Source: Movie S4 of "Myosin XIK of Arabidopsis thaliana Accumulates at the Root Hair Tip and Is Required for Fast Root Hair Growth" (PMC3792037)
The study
The authors film living root hairs of Arabidopsis thaliana seedlings, comparing wild type with xik mutants, and use fluorescent markers to ask what the actin-based motor protein myosin XIK does during tip growth and where in the cell it is found.

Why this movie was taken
It is a drug test on one root hair of a seedling expressing YFP-XIK (yellow fluorescent protein fused to myosin XIK, under the native XIK promoter, in the xik-3 mutant). Top panel: DIC (transmitted light). Bottom panel: YFP-XIK fluorescence, shown in grey, wide-field, focused near the centre of the hair. The root hair tip is at the right. Latrunculin B, an inhibitor of actin polymerization, is applied at 100 nM at time 0; earlier frames are before treatment. The hair shifted at that moment and focus had to be re-established. Frames are 30 s apart; the printed clock runs from -4.0 to 12.5 min. No scale bar is visible in the frames supplied.

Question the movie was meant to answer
Does interfering with actin affect the distribution of YFP-XIK in the root hair, or the hair's growth and appearance, and if so how, where and when?

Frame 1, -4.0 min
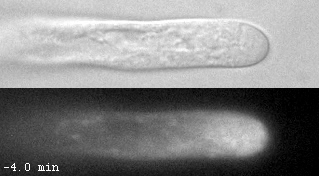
A root hair is a single epidermal cell that grows only at its tip, where secretory vesicles fuse with the plasma membrane and deliver wall material to the dome. In root hairs generally, actin bundles along the shank serve as tracks for myosin XI motors that drive streaming and carry vesicles forward, while finer, rapidly turning-over actin lies near the apex. Myosin XIK is a major motor in this system, and here YFP-XIK stands in for the missing native protein. Latrunculin B binds actin monomers and blocks polymerization, so dynamic filaments should fail first; the test is whether XIK's position and the hair's growth depend on them.

Before the drug, this hair has the organization of a growing cell: the dome holds smooth cytoplasm largely free of big organelles, probably the vesicle-rich clear zone, and granular, strand-like cytoplasm fills the region behind it. YFP-XIK is concentrated throughout the apical dome and declines toward the shank, where a few faint spots may be motor bound to organelles. Some of this gradient could reflect denser cytoplasm at the tip and vacuole farther back, since wide-field signal sums through depth. One frame cannot show growth; the advance of the dome must establish that.

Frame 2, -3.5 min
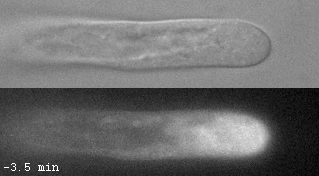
The hair appears to be growing: its dome has moved forward slightly while the contours of the shank stayed in place, as expected if new wall is added only at the apex. One 30 s step is small, so later frames must confirm the rate. Behind the tip, the granular cytoplasm and strands have completely rearranged, which fits active streaming, in plants generally driven by myosin XI along actin bundles.

The smooth apical cytoplasm now reaches farther back, and YFP-XIK fills the same region more evenly, with a steeper drop toward the shank. This match suggests that XIK accumulates with the vesicle-rich cytoplasm, probably on vesicles or their actin tracks, and that the zone's rear edge shifts as organelles stream in and turn back. Overall brightness differs between the frames in both panels, so the brighter tip alone does not show that more XIK arrived; the changed shape of the gradient is better evidence of redistribution. All this precedes the drug, so such fluctuation is part of the baseline.

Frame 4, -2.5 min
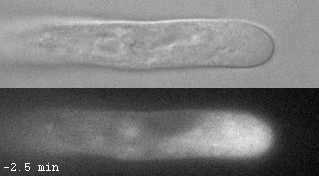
The hair is growing at its tip: the dome has advanced in both 30 s steps while the bends in the shank wall stayed in place, confirming the earlier tentative reading. YFP-XIK remains concentrated at the apex and moves forward with it, so the accumulation is being maintained as the cell lengthens, probably by continued delivery and retention of motor and vesicles.

The rear of this domain is far less stable. XIK first extends back as a central tongue, then lies along one flank, while a sharply bounded weak region occupies the other. A slanting strand in DIC runs close to that boundary, so the weak region is probably a vacuole lobe displacing cytoplasm rather than a local loss of motor. A diffuse XIK patch farther back lies among granular material, perhaps thick cytoplasm or clustered organelles. Untreated streaming therefore reshapes the rear edge within 30 s; a drug effect would have to exceed that, or reach the apex itself.

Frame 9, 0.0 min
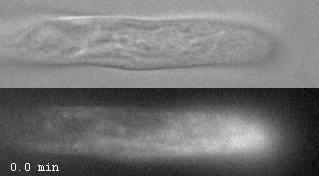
Up to the drug, the hair sustains steady tip growth: its dome advances by nearly equal amounts in each 30 s step to -0.5 min, while the bends in the shank stay put. Wall and membrane delivery is therefore probably continuous, giving a firm baseline rate. YFP-XIK keeps pace at the apex, but its rear edge remains fluid. The weak region along one flank shrinks and disappears by -1.5 min, and others appear elsewhere in the shank, supporting mobile vacuole lobes rather than lasting loss of motor. By -0.5 min granules and strands reach closer to the dome and the strongest XIK signal lies nearer the apex, again consistent with XIK following the clear zone.

At 0.0 min latrunculin B has just been added. XIK is still enriched apically; its softer, dimmer edge coincides with a defocused dome, so it is not evidence of dispersal. Neither growth nor a drug response can be judged from this frame.

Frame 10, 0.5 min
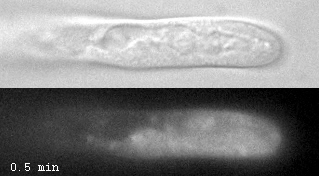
Within 30 s of adding latrunculin B, the hair has lost the polarized layout of its tip. YFP-XIK no longer peaks in the dome but is spread almost evenly through the front half of the cell, ending abruptly at its rear, with only faint local patches, and refractile granules lie just behind the apical wall, where the clear zone had been. A likely cause is that dynamic apical actin, which depends on fresh polymerization, is failing, so vesicles and motor are no longer held at the tip and larger organelles are no longer kept out. In other growing Arabidopsis root hairs the tip pool of XIK is constantly renewed rather than resident (PMC3432474), so it could drain this fast once delivery or retention fails.

The dome is still slightly out of focus, but at 0.0 min it was more blurred and still showed the gradient, so blur alone does not explain the flattening. The jolt of adding the solution could also disturb the tip, and XIK briefly spread back before treatment, so persistence is the test.

Farther back, a rounded, strand-bordered region weak in XIK is probably vacuole. The dimmer shank may partly reflect its blur. Because the hair shifted, the dome's new position does not measure growth.

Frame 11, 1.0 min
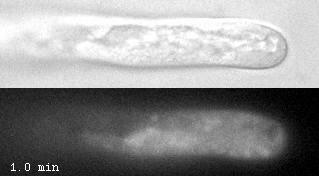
The loss of tip polarity has persisted for a second frame, so it is less likely to be a brief jolt from adding the solution. YFP-XIK still has no apical peak, even though the dome wall is now sharply focused. Its strongest signal lies well behind the tip, in the cytoplasm bordering the vacuole-like region.

Within the dome, one flank has become weak in XIK, leaving a dim rim against the apical wall. Refractile, strand-bordered material occupies about the same place in DIC, so a large organelle or vacuole lobe has probably pushed in where it was previously excluded. The opposite flank keeps smooth cytoplasm and some brighter XIK, perhaps a displaced remnant of the clear zone. This fits failing apical actin that no longer retains vesicles and motor or holds organelles back.

Streaming has slowed abruptly. Before the drug almost no internal structure could be recognized from one frame to the next; now much of the granular and strand pattern keeps its place over 30 s, even though the focus changed in between. Some granules have still rearranged, so movement has not stopped. The dome lies farther forward and looks blunter, but the focus change leaves both growth and swelling uncertain.

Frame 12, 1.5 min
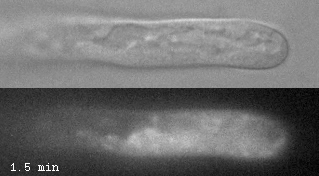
The hair still lacks a tip-focused pool of YFP-XIK 1.5 min into latrunculin B, which further favours a drug effect over a passing jolt. The front of the cell keeps losing XIK, and the strongest signal remains in the cytoplasm beside the vacuole-like region, with patches trailing back along the shank. The general brightening does not itself mean more motor.

Near the apex, XIK remains weak on the flank occupied by strands and granules, but a short band now stands out along the wall toward the other flank. It is probably cytoplasm squeezed between the wall and an intruding organelle, or a remnant of the vesicle pool, rather than a rebuilt clear zone.

Bulk streaming has largely stopped: the vacuole-like region, the main XIK patch and most granules hold their places over 30 s, whereas before treatment the same interval erased the pattern, and only local rearrangement remains. Long-range delivery has therefore failed along with tip retention, which fits loss of working actin transport but does not show whether the tracks themselves are gone. The dome has edged forward while the shank bends stayed in place, suggesting that some growth continues without the normal XIK peak; one small step cannot give a rate.

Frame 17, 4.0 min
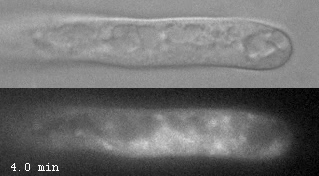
The hair's tip is being taken over by large compartments. At 2.5 to 3.0 min the strand-bordered material in the dome resolves into two adjoining, sharply outlined bodies separated by a thin partition, the front one against the apical wall; by 4.0 min the rear one has enlarged and the partition is shifting toward the apex. Two rounded bodies sharing a boundary are more easily read as vacuole lobes than as a nucleus, though there is no marker. Their entry fits a loss of the fine actin thought to keep large organelles back. YFP-XIK drains from the space they fill, most of it by about 3 min, leaving mainly a patch of motor on the opposite flank of the dome.

Behind them, XIK resolves into coarse clumps. Two lie among clustered granules by 2.5 min and only creep tipward, by about their own width or less, through 4.0 min, so streaming remains arrested. Motor is probably stalled on organelles or remaining actin, or simply confined to cytoplasm between vacuole lobes.

The dome still creeps forward at about half the pre-drug rate, in steps that shrink late in the interval, while the shank bends hold. Growth therefore outlasts the apical XIK peak but is faltering.

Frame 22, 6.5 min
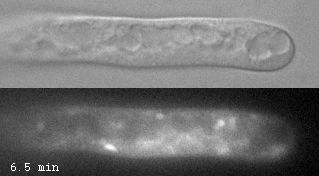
The motor is now condensing into bright foci while bulk transport around it stays arrested. From about 5.0 min a streak of YFP-XIK beside one flank of the shank sharpens where it lies and becomes the brightest object by 6.0 to 6.5 min. On the opposite flank a mid-shank spot sharpens without moving, while two subapical spots creep tipward together by about their own width and only the rear one brightens. The broad XIK pool between the flanks holds its brightness, so the foci need not drain it. The motor is probably gathering on collapsed or latrunculin-resistant actin bundles, or on organelles stuck to them; aggregation of freed motor is also possible.

The compartments in the shank become rounder and smoother, and in the dome the partition between the two bodies retracts to a short spur, so they are becoming one. This strengthens the vacuole reading over a nucleus, and fits lobes joining and relaxing as actin-supported strands fail. The XIK patch persists on the opposite flank of the dome, with no apical peak re-forming.

The dome advances at only about a quarter of the pre-drug rate. The newly built tip segment bulges slightly toward the flank that keeps the XIK patch, by a few percent of the hair's width, so the remaining growth may be less precisely focused, though refocusing may add to this.

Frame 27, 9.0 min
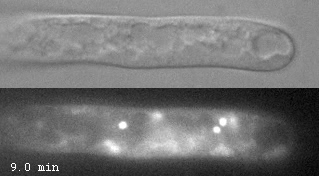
The hair has now effectively stopped growing: its dome advances by less than a tenth of the pre-drug rate over these 2.5 min, so the creeping growth seen earlier has run out. Expansion thus outlasted the apical YFP-XIK peak by several minutes, perhaps using vesicles already near the membrane.

XIK continues to condense locally. A faint mid-shank spot brightens steadily into a compact, round focus, and a weak neighbour of the bright subapical spot does the same. Both drift only slightly, so they appear to gather motor from nearby rather than arrive by long-range transport. The focal plane moves through the hair during this interval, sharpening the shank walls, so part of their brightening, and of the broadening of the streak on the flank, may be focus. Yet no such foci were seen at 0.0 min, when the shank was in comparably sharp focus, so they are new structures. Motor aggregates, motor-coated organelles and actin remnants all remain possible.

In the dome the partition is gone and a single rounded compartment remains, which fits two vacuole lobes having joined. The XIK patch beside it fades somewhat, with no sign that apical polarity is recovering.

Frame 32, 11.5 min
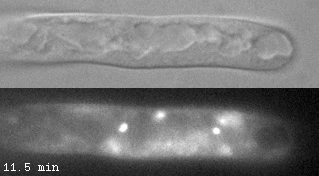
The hair remains arrested, with no forward movement of the dome, while its interior keeps relaxing without directed transport. In the shank, smooth, sharply outlined compartments replace much of the granular texture, and one broad lobe gains a continuous curved border. These are probably vacuole lobes rounding or merging as actin support fails, although the focal plane is still shifting toward sharper shank walls and a softer dome, which also sharpens them. The XIK patch beside the tip compartment dims and blurs a little but persists, so some motor-containing cytoplasm is still held on that flank without restoring growth.

The XIK foci now diverge. One of the subapical pair dims and blends into a widening neighbouring patch, while its partner stays compact. The mid-shank focus becomes oblong and tilts almost in place, and the spot near the flank condenses further. The streak on the opposite flank keeps softening. Changes in shape and sharpness that run in opposite directions within one cell do not identify the foci; motor aggregates, motor-coated organelles or short actin remnants remain possible, and the fading focus may partly have left the focal plane.

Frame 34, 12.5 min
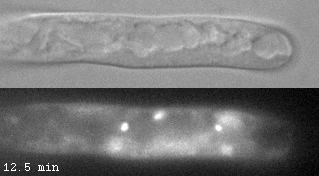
The hair ends the movie arrested and without tip polarity: its dome does not advance and no apical YFP-XIK peak re-forms, although a dim XIK patch still lies beside the tip compartment. That compartment now has an almost continuous curved border, and a lobe midway along the shank bulges where an oblique strand lay at 11.5 min. Both fit vacuole membrane rounding as actin support weakens.

The bright XIK foci persist but shift by less than about their own width, in different directions; the compact subapical one edges toward the broad patch beside it, while the flank focus becomes oblong. This looks like local drift or displacement by relaxing lobes, not sustained transport, and their identity remains open.

Overall, the apical XIK peak vanished within 30 s of latrunculin B and streaming was largely arrested within about 1.5 min, whereas growth faded over several minutes. Holding XIK at the tip therefore probably requires dynamic actin, and its loss precedes growth arrest without proving that it causes it. One hair, without a mock treatment or washout, cannot fully exclude handling effects.

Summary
A root hair lengthens only at its tip. In root hairs generally, myosin XI motors move organelles and vesicles along shank actin bundles, while fine, dynamic actin near the apex helps keep vesicles there and large organelles out. From -4.0 to -0.5 min this hair grew steadily, by about a quarter of its own width. YFP-XIK stayed enriched in the smooth apical cytoplasm as the dome advanced, although the rear edge of that domain reshaped every 30 s. Untreated growing hairs in a companion movie likewise keep XIK at the tip.

Latrunculin B was added at 0.0 min. By 0.5 min the apical XIK peak was gone and granules had reached the dome; from 1.0 min the strongest signal lay well behind the tip, and the dome lost most of its XIK by about 3 min. Streaming fell abruptly and was largely arrested by 1.0 to 1.5 min. Two compartments, probably vacuole lobes, rounded up in the dome by 2.5 to 3.0 min and had become one by about 7.5 min. Growth continued at about half its earlier rate to 4.0 min and a quarter to 6.5 min, and had effectively stopped by 9.0 min, with only slight bulging on one flank. From about 5.0 min XIK condensed into bright, nearly stationary foci. Neither the apical peak nor growth had recovered by 12.5 min.

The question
Yes, in this hair. YFP-XIK is apical at -4.0 and still at 0.0 min, absent as a peak from 0.5 min onward, patchy behind the tip at 1.5 min, and in bright foci plus a broad shank pool at 6.5 and 12.5 min. The clear zone is invaded and streaming collapses within about a minute, and growth fades over several minutes. The movie answers clearly that distribution, growth and appearance changed after treatment, but only partly that actin loss caused it. Actin is not imaged here, one hair is shown, and mock treatment and washout are missing. In the companion movie of the actin marker YFP-FABD2 under the same treatment, frame-to-frame rearrangement also drops within about a minute, yet thick shank bundles persist for minutes and marker signal in the dome rises. The early failure may therefore be of dynamic or ordered actin rather than loss of all filaments. The shift and refocusing blur the first response, and focus drifts again from about 7 min. XIK loss precedes arrest but need not cause it.

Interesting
1. Growth outlasts the apical XIK peak and streaming by minutes. In other growing hairs the tip XIK pool is rapidly renewed (PMC3432474), which would let it drain fast, while vesicles already near the membrane may sustain growth, or a little XIK may suffice. The delay is fairly certain, and the actin-marker hair also keeps growing for several minutes; its cause is not known. Image XIK with a secretory vesicle marker and measure growth, with mock controls.

2. XIK foci brighten almost in place, and some later change shape or blend into neighbours. They could be motor aggregates, motor-coated organelles or residual actin; the actin-marker hair also ends with bright actin spots. Local accumulation is likely, because the streak brightens before the focal drift and no foci are seen at 0.0 min in comparable shank focus; identity is open. Co-image actin and organelle markers, test photobleaching recovery, and compare a motor-dead or tail-only XIK.

3. Late in the movie, rounded compartments crowd one side of the hair while smooth cytoplasm holding the broad XIK pool lines the other. Clear-zone cytoplasm may have been displaced rearward, so some XIK "redistribution" may be cytoplasm moving. I am moderately sure of the separation and unsure of its origin. Test with a tonoplast marker and free cytosolic fluorescent protein, comparing their ratio with XIK.

